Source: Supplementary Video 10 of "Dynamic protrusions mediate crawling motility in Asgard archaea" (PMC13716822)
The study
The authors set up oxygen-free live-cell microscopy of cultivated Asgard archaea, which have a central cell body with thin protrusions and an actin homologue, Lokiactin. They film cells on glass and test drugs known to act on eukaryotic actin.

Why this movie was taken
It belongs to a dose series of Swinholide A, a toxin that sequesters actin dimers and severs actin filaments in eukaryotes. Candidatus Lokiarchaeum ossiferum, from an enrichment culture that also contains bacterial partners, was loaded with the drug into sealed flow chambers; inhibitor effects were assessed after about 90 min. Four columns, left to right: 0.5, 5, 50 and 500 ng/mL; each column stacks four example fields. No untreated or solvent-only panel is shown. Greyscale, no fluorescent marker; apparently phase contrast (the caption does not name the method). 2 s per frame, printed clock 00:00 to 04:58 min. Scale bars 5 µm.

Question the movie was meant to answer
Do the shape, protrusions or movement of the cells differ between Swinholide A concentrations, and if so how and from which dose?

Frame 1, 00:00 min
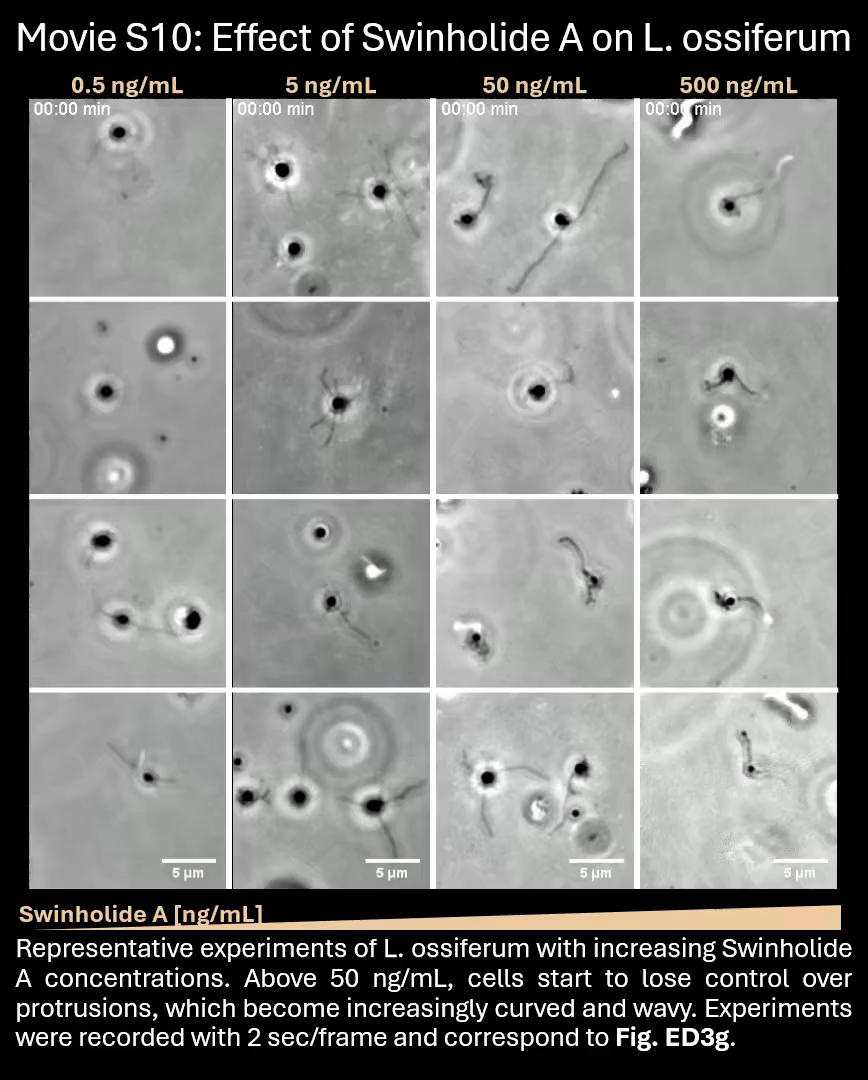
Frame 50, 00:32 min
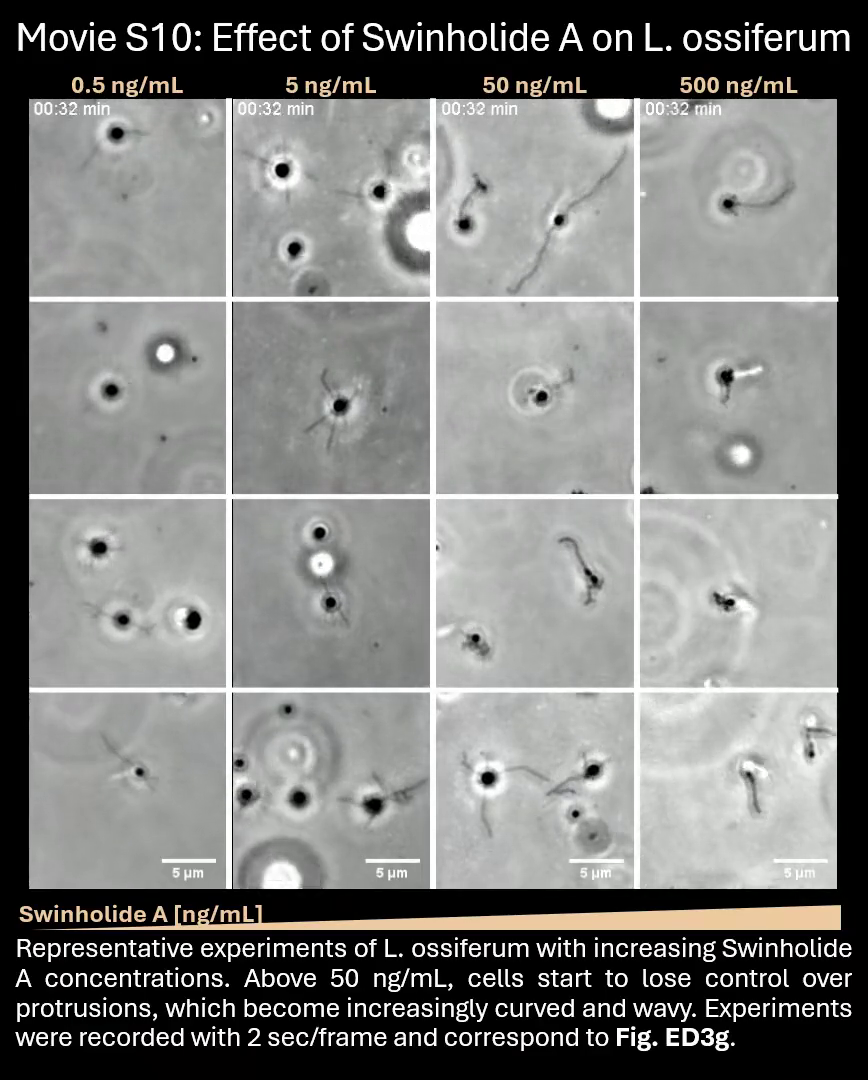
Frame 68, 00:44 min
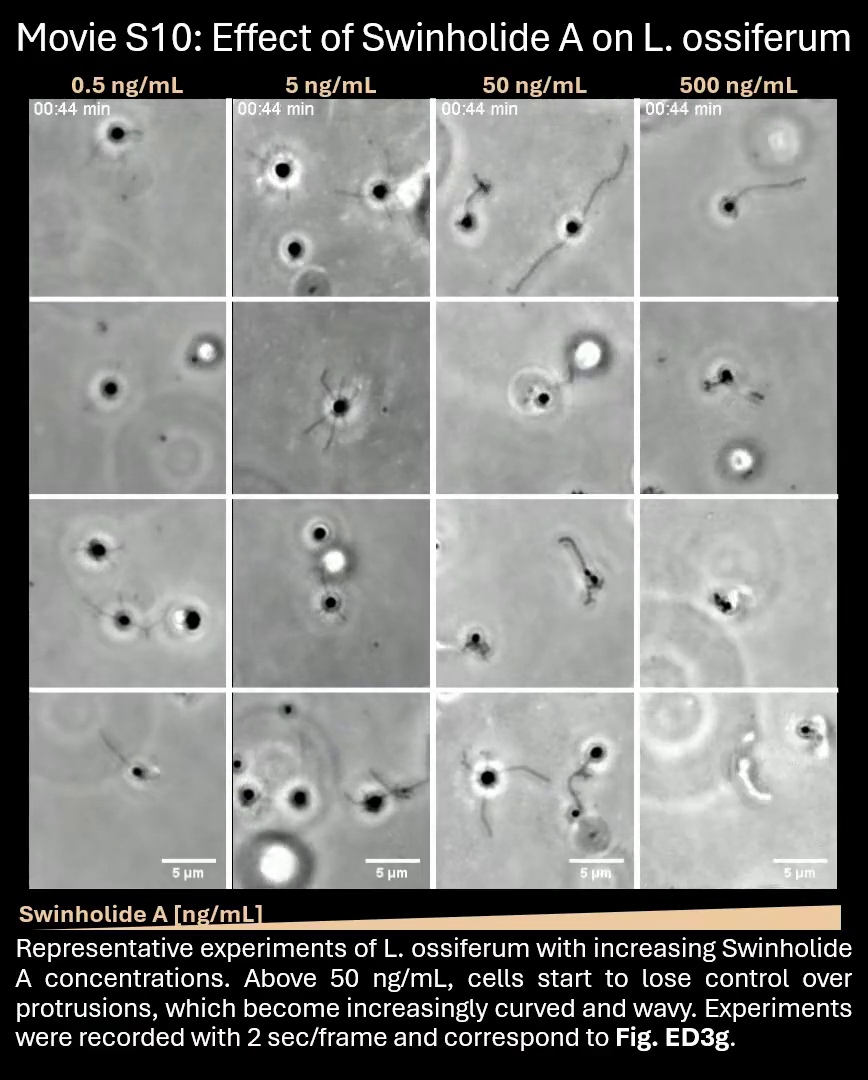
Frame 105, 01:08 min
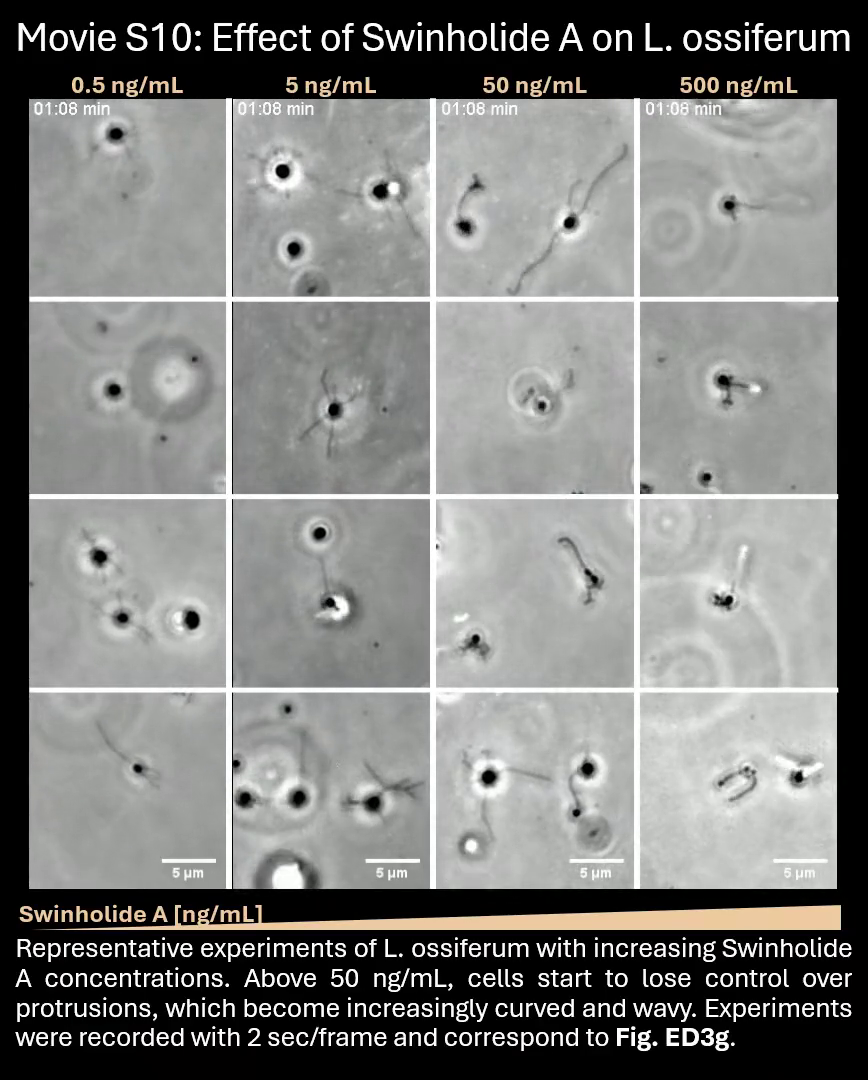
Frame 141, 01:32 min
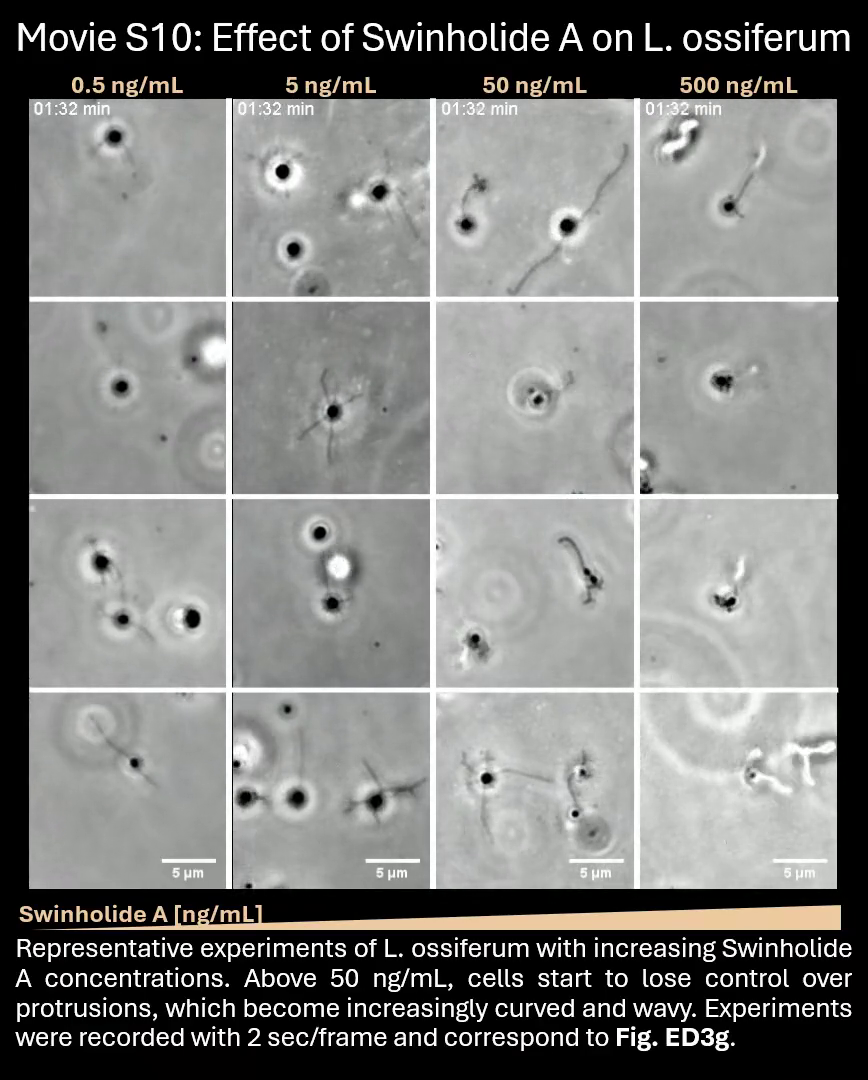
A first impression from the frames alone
A retracting protrusion leaves a small dark spot where its tip had been. Seen: at 00:00-00:06 the lower cell's nearly straight arm ends at or beside a small dark spot. The arm shortens from about 00:16, and the spot remains at the same place to the end of the movie, alone on the glass. Inference: the tip may have been held on a pre-existing particle or small partner cell, or the cell may have left behind an adhesion patch or membrane remnant. Release from such a foot would also explain the initial fast loss of length. The notes follow the retraction but not the spot.

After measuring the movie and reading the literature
Dark speck by a retracting arm looks separate
In the one event seen, the small dark dot left after an archaeal cell pulled back its arm was already visible as a separate object about 0.7-0.8 micrometre beyond the visible arm end, so it is probably a particle stuck to the glass, although the film starts too late to prove that the dot was there before the arm.

The deciding test cannot be run: the film begins with the arm already in place and nothing is labelled. What follows rests on one arm of one cell at 5 ng/mL Swinholide A.

The dot is real and fixed. It is there from first frame to last, and remains when the arm has gone. But it was not at the visible tip. In 10 of 10 steps before the collapse, the arm ended 8-10.5 px short of the dot's centre, mostly about 0.75-0.84 um. The gap is as bright with the arm as without it. A thread below phase-contrast resolution could still cross it.

Retraction was abrupt: slight thinning at 18 s, then about 2.6 um of visible length lost in one 2-s step. This is nominally faster than the paper's fast class (11.4 um/min). Recoil and lifting off focus cannot be told apart here.

Three measurements do not fit neatly. At the collapse the dot's depth rises from 45 to 50, a change equalled in 9% of steps. The dot creeps about 0.13 um away from the cell between 0 and 44 s and partly back; the creep begins before release, the lower cell body moves similarly but the upper one less. Later the dot darkens by over half. The cell bodies darken too, as focus drift would give, but they lighten again at the end when the dot does not, and a comparison dot in another field is unchanged.

Similar dots occur without arms: one in field 2 at 5 ng/mL is close in depth and width, and wider ones lie in fields at 0.5 and 500 ng/mL. In Movie S2 one lies on bare glass before a cell lands and stays as arms pass. Such dots are sparse, though: a random position has about a 0.7% chance of lying within 0.85 um of one, or about 26% for any of an assumed 40 tips. Coincidence is plausible for a case picked afterwards, not certain. S3 and S12 show no obvious new dots in early/late views, without a count of retractions.

The text does not discuss such dots; Extended Data Fig. 3g, which shows this experiment, was not available. Macrophage filopodia do leave membrane particles, and Asgard cells make vesicles, so a footprint is plausible biology.

Verdict: a pre-existing particle with no grip is most likely (about 75%); a grip through an unseen thread or an earlier deposit remains possible. Seen: a separate dot and an abrupt collapse. Untested: identity, order of arrival and cause.

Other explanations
1. Pre-existing particle that held the tip through a thread too thin to see (~13%). For: arm thins just before a one-step collapse; chance proximity is uncommon; spot creeps away from the cell around the collapse. Against: nothing dark in the gap; creep begins before release and no distinct step follows.
2. Membrane remnant or adhesion patch laid by this arm before filming (~10%). For: Asgard cells make vesicles and blebs; later darkening is not mirrored by the field 2 spot. Against: spot is complete and separate at frame 1.
3. Deposit formed at the collapse itself (~2%). For: 45 to 50 depth change. Against: the spot existed before, and 9% of steps change as much.
Separately, the arm may have lifted out of focus and not shortened; not excluded, does not change the spot.

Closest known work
Nearest: PMC6750930 (opened): macrophage filopodia and lamellipodia leave ~30-nm membrane particles on the substrate. Same: particles where protrusions had been. Differs: lawns of deposited particles shown by live imaging plus SEM; here one ~0.4 um spot that was separate before retraction.
PMC9834061 (passages opened): L. ossiferum has surface-bound vesicles and blebbed protrusions in fixed EM; no live deposition.
PMC7015854 (passages opened): Asgard strain MK-D1 makes 50-280 nm vesicles and bleb chains.
PMC11473597 (migrasome review, abstract only): vesicles on retraction fibres; no fibre seen here.
PMC13716822 (source, opened): retraction and detachment.
Left as new: nothing established; only an unlinked spot.

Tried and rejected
A bent arm tail round the spot: not significant in the difference image and a similar arc persists, probably a phase ring. Deposition read from darkening: weakened, not excluded, by parallel darkening of the bodies. My earlier wording that the spot neither moves nor changes at release was too strong and is replaced by step statistics. Failed scripts: memory, edge spot. Chance estimate is crude: detector hits include cell granules and debris, and 40 tips is assumed.

